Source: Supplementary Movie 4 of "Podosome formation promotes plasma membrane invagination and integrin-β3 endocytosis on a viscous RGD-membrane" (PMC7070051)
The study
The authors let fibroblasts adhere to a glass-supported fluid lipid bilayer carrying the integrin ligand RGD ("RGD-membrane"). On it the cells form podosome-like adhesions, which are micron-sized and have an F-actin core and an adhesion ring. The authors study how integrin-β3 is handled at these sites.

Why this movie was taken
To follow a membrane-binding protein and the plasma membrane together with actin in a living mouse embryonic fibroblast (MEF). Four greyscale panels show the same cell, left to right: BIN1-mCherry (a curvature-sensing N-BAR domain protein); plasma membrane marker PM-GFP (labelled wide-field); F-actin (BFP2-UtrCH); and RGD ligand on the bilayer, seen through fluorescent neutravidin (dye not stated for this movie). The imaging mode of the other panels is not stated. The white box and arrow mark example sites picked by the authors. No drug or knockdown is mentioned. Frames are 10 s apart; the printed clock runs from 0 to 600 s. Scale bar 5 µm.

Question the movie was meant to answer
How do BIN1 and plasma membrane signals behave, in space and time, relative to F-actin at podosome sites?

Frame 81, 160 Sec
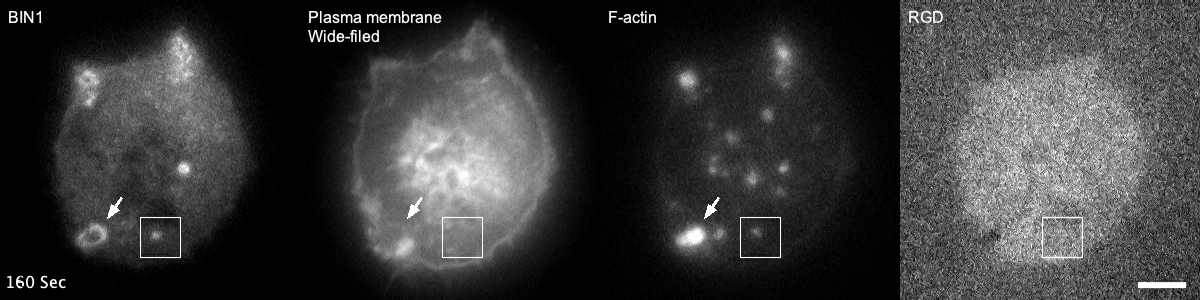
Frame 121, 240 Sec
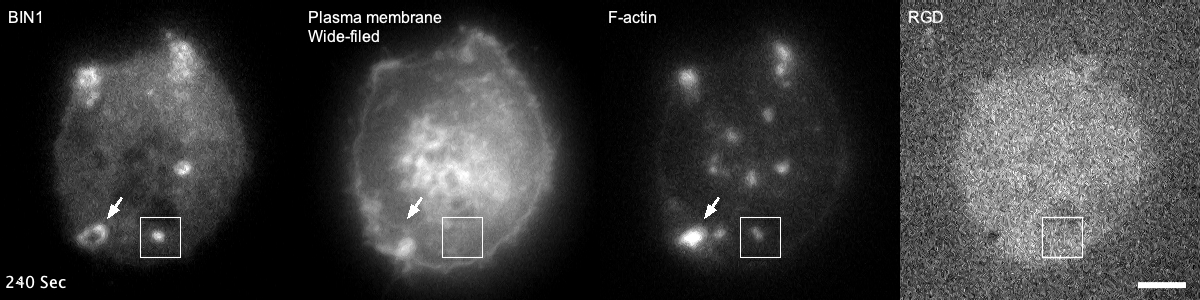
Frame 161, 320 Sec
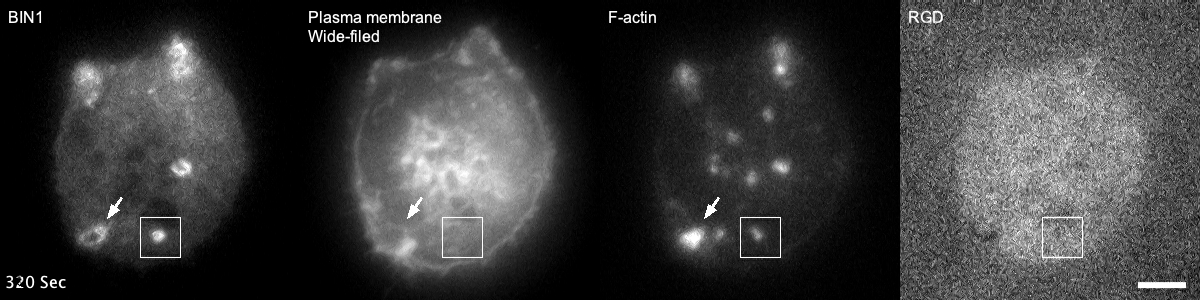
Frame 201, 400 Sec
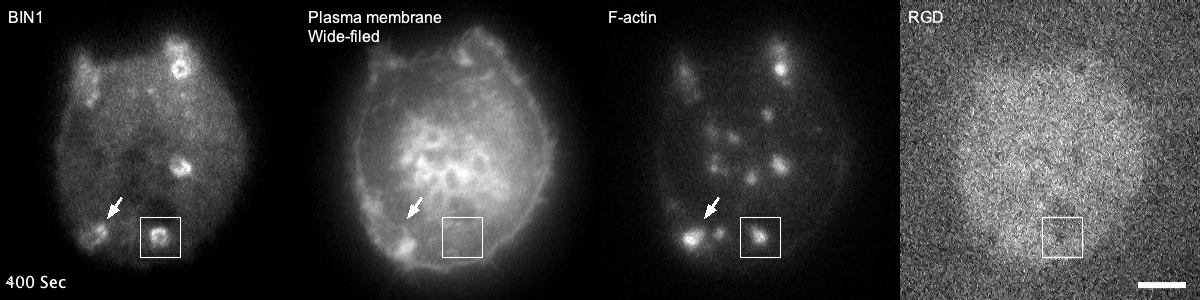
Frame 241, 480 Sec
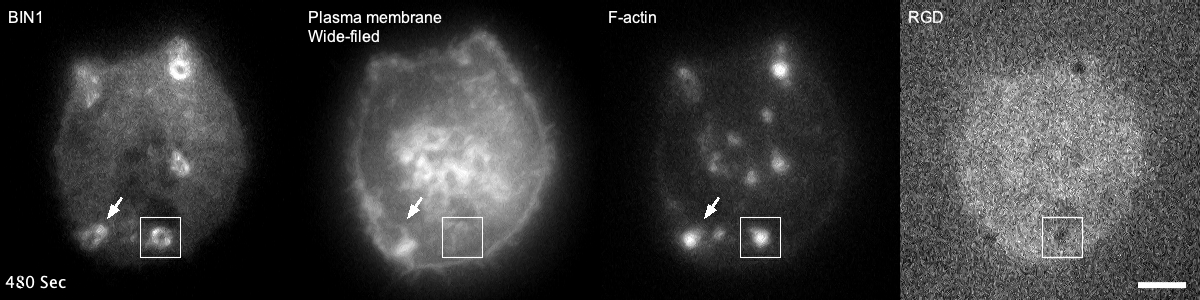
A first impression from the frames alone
The boxed core does not simply enlarge in place: the actin seed shifts and stretches into a short bar, then a dense core forms at one end and leaves a transient tail. Seen: the boxed actin is a small round spot at 0-80 s and shifts by a few tenths of a micron by about 150-160 s. It is clearly oblique and elongated by about 200-300 s. By about 360-420 s it is a wedge with a dense head toward the cell margin and a fainter tail pointing inward. The tail is still visible near 460-490 s and the core is rounder by 560-600 s. The shape change overlaps the BIN1 rise (160-240 s) and precedes ring opening (about 350 s). The notes describe core growth but not this polarity. Inference: BIN1 may gather on an elongated actin-membrane structure, such as a short fold or tubule, and the podosome core may then nucleate at one end. Alternatively, a second actin site forms beside the seed and replaces it. Either differs from a seed core that simply grows and pushes.

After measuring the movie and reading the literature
One podosome core forms beside its actin seed
In one podosome of one fibroblast, the dense actin core did not grow from the middle of the small actin spot already there but appeared within about 0.1 micrometre of a neighbouring spot of the membrane-bending protein BIN1, while a fainter actin tail remained about 0.8 micrometre away.

First the limits: this is one podosome in one cell. Of two forming sites measured in that cell, one shows the key gap; of six podosome sites in five other movies, none shows a clear bar with a lasting tail. Cause was not testable.

A podosome is usually pictured as an actin core that pushes on the substrate, with bent membrane and BIN1 gathering around it. The first reader noticed that the boxed podosome does not simply swell in place. That holds up. The actin spot is round until about 120 s, jumps 0.37 µm together with its BIN1 companion, then becomes oblique, with aspect 1.4-1.5 on a steady axis at 200-320 s. The neighbouring spot does not share the jump and panel drift is negligible then.

Two spots describe the shape better than a graded bar from 240 s, though not at 200 s. The same model also 'wins' over an ellipse on the round early seed by adding a halo, so the stronger evidence is that the second component is compact and stable. The inner spot keeps its place and brightness from 220 to 460 s; the outer one, 0.8 µm away, brightens and moves toward the margin. The tail is most likely the old seed and the head a second site. A seed that splits remains a serious rival, because the inner spot recedes slightly as the outer one appears.

From the first image BIN1 sits 0.31-0.35 µm beside the seed. Later the BIN1 ring and the core share a centre within 0.9 px, but a second site has a 1 px early offset, so up to a third of the gap may be registration. The head appears within 0.1 µm of the BIN1 focus and 0.8 µm from the tail. BIN1 had nearly doubled by 180 s, while fitted actin there had risen only from 19 to 28. This argues against BIN1 coating the whole bar. That BIN1 directs the core is untested.

The paper does not describe this. Its kymograph of the event runs almost horizontally, which hides the mostly vertical early offset. It already plots BIN1 peaking before actin in 18 podosomes, so only the location is new. Searches found fission of whole rosettes, not off-centre birth of one core, but the open collection lacks some macrophage work. A modest lead, worth testing with calibrated two-colour super-resolution on many new podosomes.

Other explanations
1) One seed stretches or splits in two: ~27%. For: tail recedes as head advances; rod marginally better at 200 s. Against: the tail stays at ~58-62, only slightly below the seed's ~74, while total actin rises.
2) BIN1 coats one elongated actin-membrane fold (first reader's first reading): ~8%. Against: BIN1 lies on the head, 0.81 µm from the tail. The wide-field PM channel shows no resolved bar, but could miss a small fold.
3) An unrelated static actin punctum happens to lie beside a forming podosome: ~12%. For: several persistent actin spots have similar brightness. Against: seed and BIN1 jump together while the neighbour spot does not.
4) Registration, drift, focus or display artefact: ~3% for the shape. For the early BIN1 gap, part may be registration: R4 has an offset of (0.4,1.1) px at 0 s; subtracting it would cut the box gap to ~0.2 µm. Against a full artefact: ring and core centres at the same box agree within 0.6-0.9 px at 400-600 s.

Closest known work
Nearest opened paper: PMC7070051 (source). Same: this event, BIN1 around the core, BIN1 peaking before F-actin. Left as new: where the core appears, i.e. beside the seed and at the BIN1 focus, in one podosome.
PMC5765046 (opened, passages): podosome rosettes arise de novo or by fission in Src-transformed fibroblasts. Same: new structures can come from old ones. Differs: multi-micron rosettes, not a single core; no BIN1 in the passages read.
PMC11082164 (abstract only): BIN1 promotes filopodia and bundles actin in vitro; not podosomes.
PMC3323523 (abstract only): dynamin, N-BAR and actin recruitment in clathrin-mediated endocytosis; related order question.
PMC4846324 (abstract only): Dab2/clathrin at integrin-beta3 on RGD-membranes; no core birth.
Macrophage podosome growth and fragmentation: searched by title, not found in this collection; a lead from memory only, so earlier descriptions of off-centre core birth may exist.

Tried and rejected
Shared drift: rejected. One ellipse and graded rod: worse than two spots from 240 s, but rod slightly better at 200 s. BIN1 on the whole bar: rejected. Two-spot fits before 200 s are broad-halo fits and after ~520 s unstable, so not used. The BIN1 ellipse fit after ~550 s (aspect ~2.1) was ignored because the ring had opened unevenly; the fit tying actin to the BIN1 centre is invalid from ~380 s, when BIN1 is a ring and component A jumps to the other side. Arrowed-podosome registration discarded: it caught the arrow graphic. The nb track in a check jumped to a brighter neighbour and was redone with a small window. R4 as a repeat, measured against my reading: BIN1-actin offset 0.10-0.13 µm at 0-160 s, rising to ~0.2 µm at 200-240 s, never the 0.3 µm gap; its actin spot also moves ~6 px, so movement alone is not special to the box. Movie 5 offsets ~0.1-0.25 µm early and noisy, near 0 at frames 80-92, then variable: no conclusion.

